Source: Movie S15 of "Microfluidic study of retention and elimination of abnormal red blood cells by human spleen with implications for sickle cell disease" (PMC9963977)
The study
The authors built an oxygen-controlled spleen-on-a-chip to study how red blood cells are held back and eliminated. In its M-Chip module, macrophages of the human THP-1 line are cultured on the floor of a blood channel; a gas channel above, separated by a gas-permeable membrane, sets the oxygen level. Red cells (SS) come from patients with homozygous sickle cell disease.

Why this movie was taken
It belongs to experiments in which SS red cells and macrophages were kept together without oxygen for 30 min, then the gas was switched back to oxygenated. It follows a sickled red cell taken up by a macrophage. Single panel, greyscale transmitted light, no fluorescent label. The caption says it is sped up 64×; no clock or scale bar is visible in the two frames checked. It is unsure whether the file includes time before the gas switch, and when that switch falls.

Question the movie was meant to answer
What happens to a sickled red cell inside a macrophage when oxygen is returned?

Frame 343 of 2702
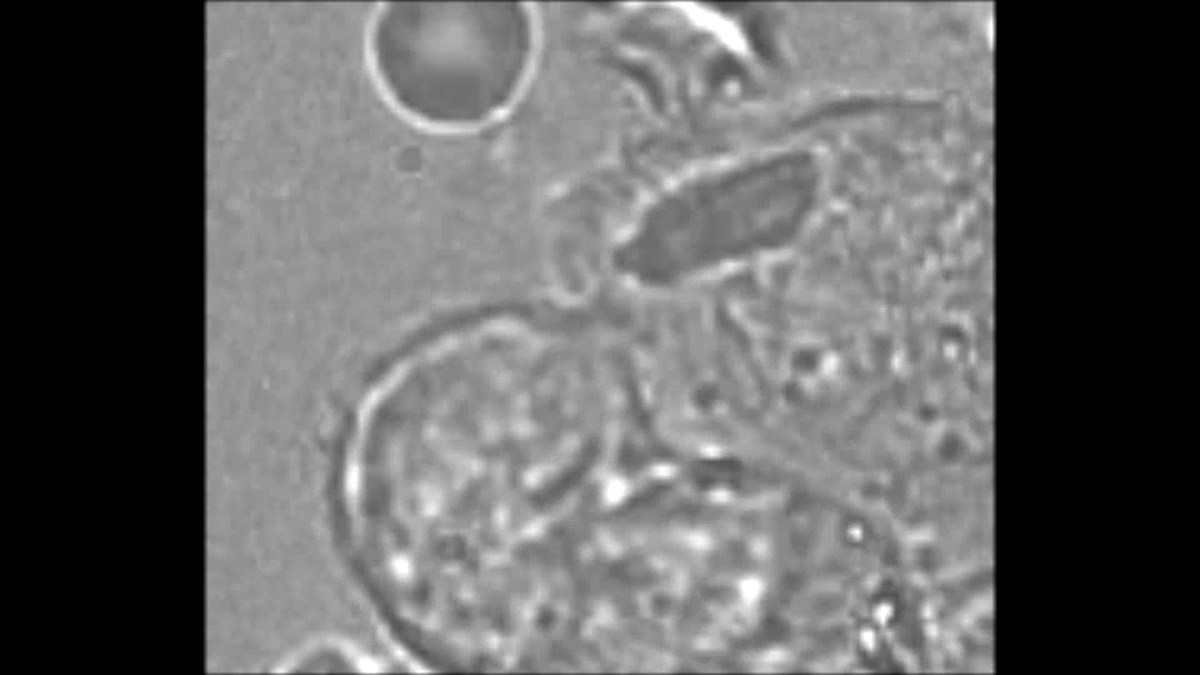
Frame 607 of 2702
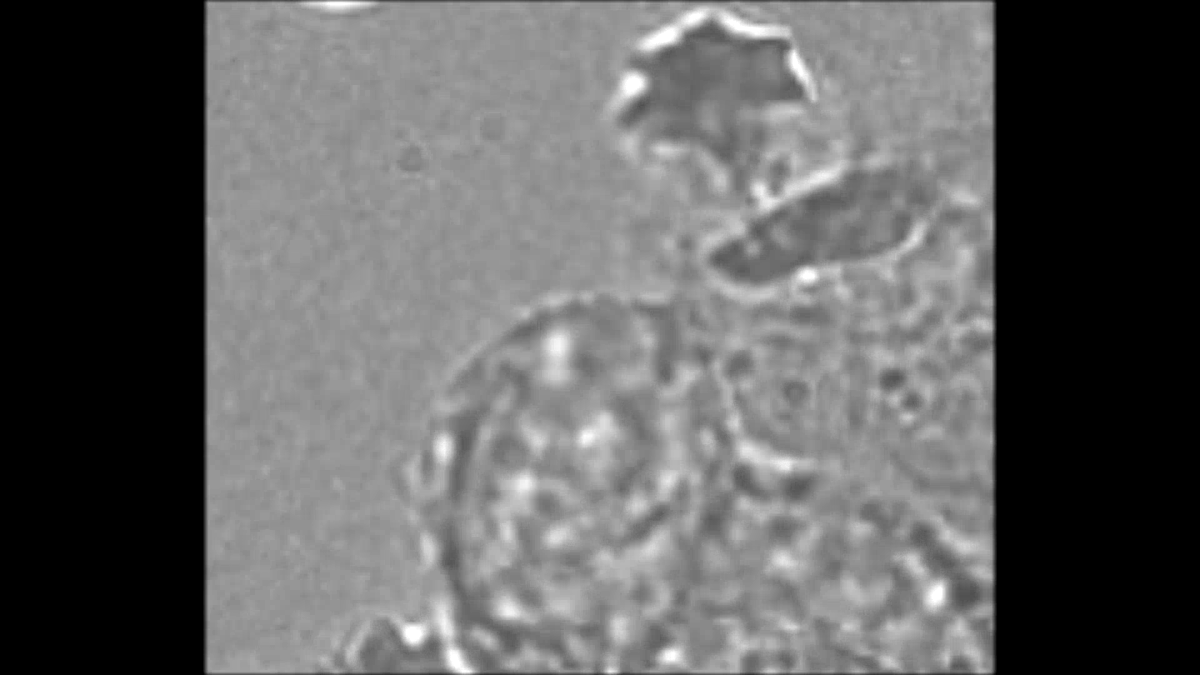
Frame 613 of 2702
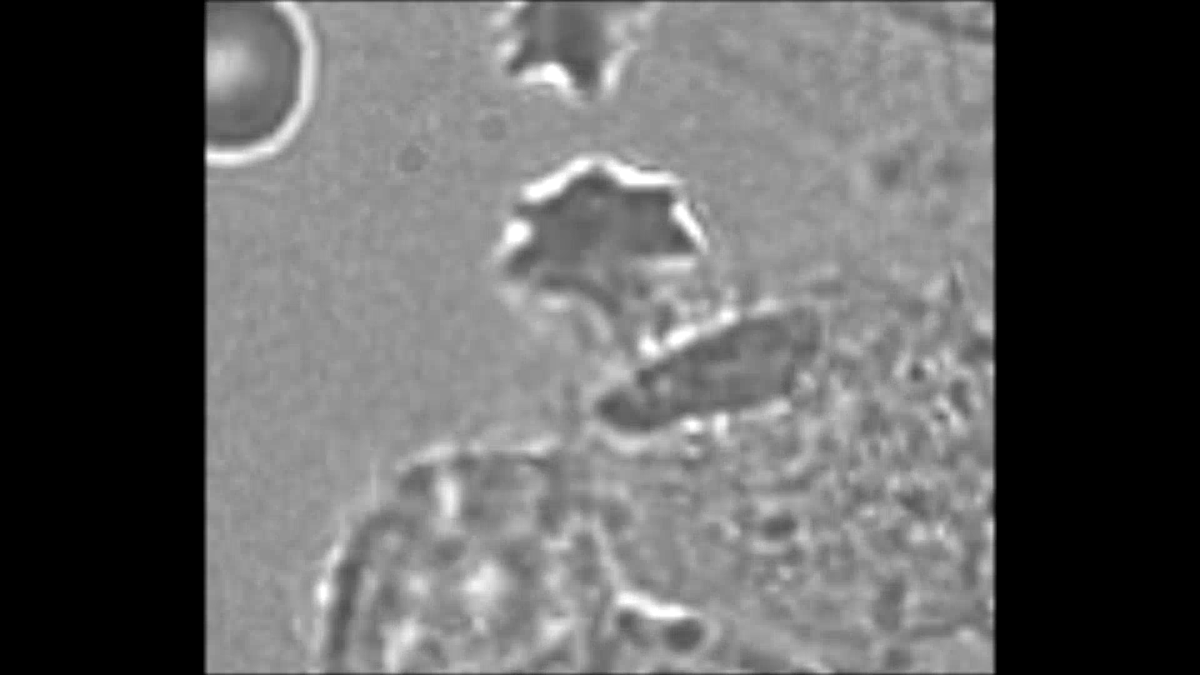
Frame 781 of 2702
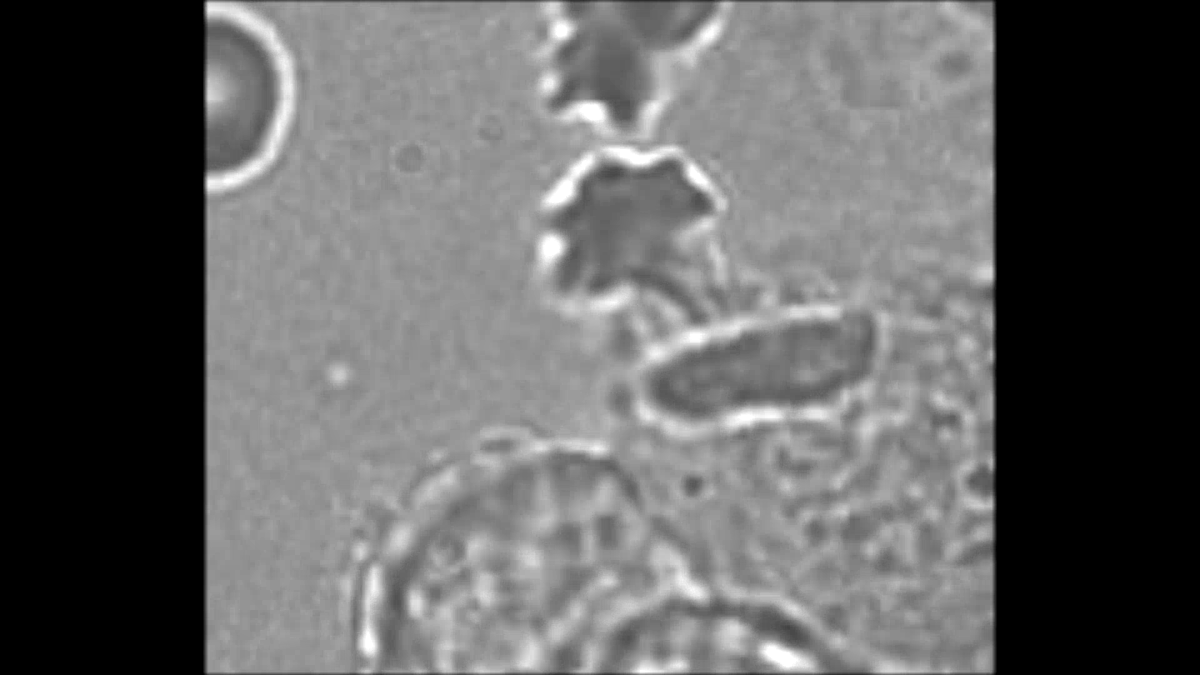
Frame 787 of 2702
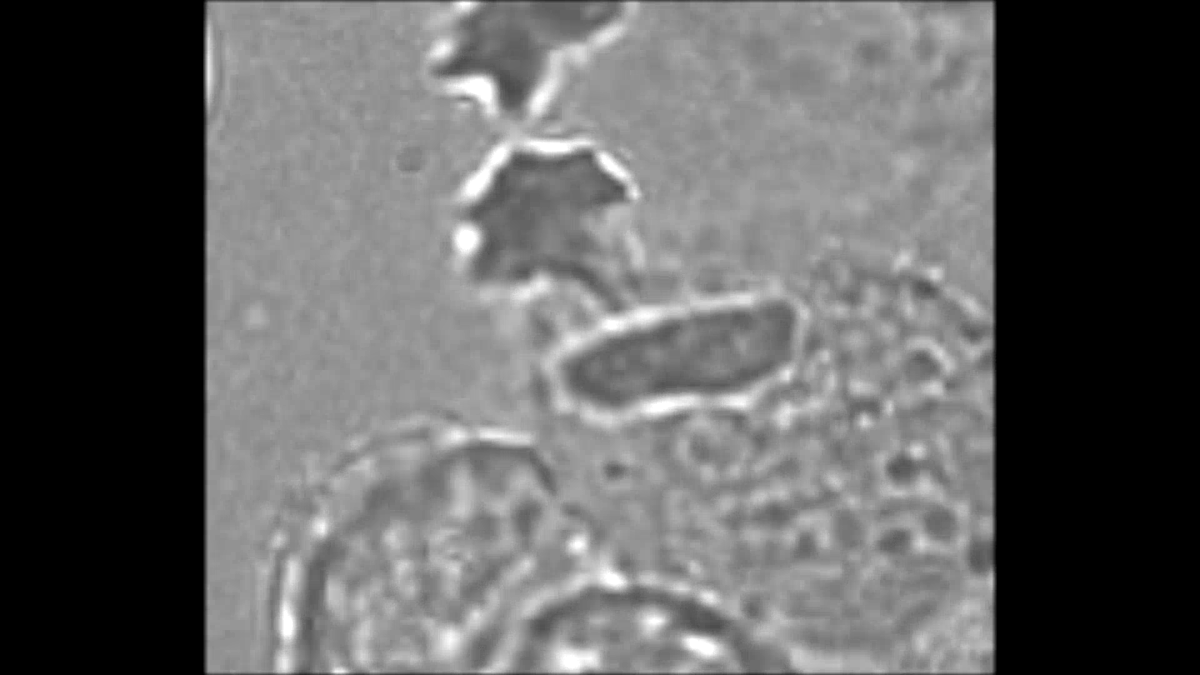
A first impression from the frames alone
Uptake seems stalled while the red cell is a stiff rod, and lobing starts only after it unsickles. Seen: the captured cell stays one unconstricted rod along the macrophage periphery from about 343 to 1251. It then shortens to an oval by about 1356, grows a knob at its inner end from about 1526, and has a third lobe by about 1963. Known: HbS polymer stiffens red cells, and macrophage phagocytic cups can constrict deformable red cells. Inference: the macrophage may have been pulling throughout, with the rod too stiff to squeeze, so returning oxygen could restart a stalled engulfment instead of rescuing the cell. The narrow necks could mark the mouth of a closing cup. One cell cannot separate this from elapsed time alone, and the notes report an ingested cell rounding into two bodies under hypoxia in S11.

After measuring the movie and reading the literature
Captured sickle cell lobes after oxygen returns
In this one film, a sickled red cell held by a macrophage stays a rod, rounds up as the red cell beside it unsickles, and later forms lobes, as the authors report; whether its stiffness had stalled uptake could not be tested here, and one hypoxic cell and the authors' counts speak against it.

Two tests that the stalled-uptake idea needs could not be run: whether the cup was open before oxygen returned, and whether the same cell would have lobed in continued hypoxia. What follows concerns one cell.

The sequence the first reader described is largely real. From about frame 350 to 1251 the captured sickle cell is one unconstricted rod at the edge of a spread macrophage. By eye it starts to shorten at 1256-1276, alongside the spiky red cell outside, which serves as an oxygen clock. Its median axes go from 250 by 75 px to 155 by 90 px (16 and 6 masks; nearly no accepted masks between). A knob appears at about 1526 and a third lobe at about 1921. The lobes are still joined at the end.

The rod may not be the starting state. Early on, with neighbours already sickled, the object is a dark body joined to a pale bulb, with ruffles around it. It is an oval at about 251 and then lengthens and narrows. The object partly leaves the field at about 201-236 and its projected area rises, so continuity and polymer growth are inferences; tilt may contribute. The knob comes about 170 frames after rounding, so softening may permit lobing but does not set it off at once.

Counts elsewhere are mixed. In Movie S14 the one engulfed rod also rounds after reoxygenation but stays mostly one body, so lobing followed in 1 of 2 reoxygenated rods. In hypoxia, 1 of 2 sickled cells lobed: S11 did, S13 did not. Elapsed time thus remains a live rival for the lobing, less so for the rounding. Against stalling, the S11 macrophage took in a stiff spindle without squeezing it first, and the authors report faster uptake of sickled cells, about 5 min (n=26) against 24 min (n=25). A model and cited experiments also favour engulfment of stiff targets. In the reader's favour, the rod stays peripheral with a bright rim, as an unsealed cell would.

A second macrophage reaches the knob end at about 1721-1801, and the third lobe buds towards it (one event). Multilobed red cells between two macrophages are known, cited in PMC8585483. The first knob came earlier, and no force was measured.

The source already shows what appears to be this cell before and after in Fig. 5D, plots rounding of five cells in Fig. 5C, and says stiff polymer delays fragmentation. The observation is in the source paper, and the added interpretation is not supported. A membrane-impermeant dye and matched rods kept hypoxic would settle it.

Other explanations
(a) Stalled cup restarted by unsickling (the reader's reading), about 0.1. For: peripheral position, necks, long static rod, bright rim. Against: S11 (1 of 1) and the authors' uptake times. Key tests, cup opening and inward progress, not run: no dye, and stage jumps leave no fixed reference.
(b) Elapsed time alone causes the lobing, about 0.25. For: 1 of 2 hypoxic sickled cells lobes (S11), the source puts 54% of internalised hypoxic cells in type I, and 1 of 2 reoxygenated rods does not clearly lobe. Against: type II cells keep their shape for up to about 3 h, and the rounding matches the neighbour.
(c) A second macrophage pulls out the third lobe, about 0.3, for that lobe only and compatible with the others. For: it reaches the knob end at about 1721-1801 and the lobe buds towards it at about 1921, 1 of 1 event. Against: the first knob precedes contact; no traction was measured.
(d) Lengthening at 251-450 is a formed rod tilting into the plane rather than growing, about 0.25. For: projected area rises. Against: width falls by about 17%, which tilt alone would not give.
(e) Focus artefact for the lobes, <0.03: they persist to 2701.

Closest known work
Nearest: PMC9963977 (source, opened): same cell, sequence and stiffness argument; it treats the cell as already inside. Left as new: only the unproven details that the object was two-part and then oval before the rod, and that a second macrophage touched the knob before the third lobe.
PMC8585483 (opened, passages): macrophages constrict soft particles into dumbbells when uptake fails, and it cites Swanson 1999 for red cells squeezed into multilobed shapes between two macrophages. Same shapes; no HbS or oxygen switch.
PMC12869388 (opened, passages; preprint): model in which stiff targets are engulfed and the softest partially engulfed or bitten.
PMC13696960 (opened, passages): cites Sosale 2015 that stiffer targets are engulfed despite CD47.
PMC10094208 (search result opening only, not opened): review.

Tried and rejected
A single threshold with nearest-component tracking lost the cell after lobing and on low-contrast frames, so only masks with solidity >0.9 were kept, which leaves gaps at the switch; no neck-width curve is given. Frame-to-minute calibration against S14/Fig. 5A and S11/Fig. 4C gave conflicting rates, so durations stay in frames. Rod position against the macrophage edge was not tracked. S13 was sought as a hypoxic control rod, but its internal detail is too poor to measure.

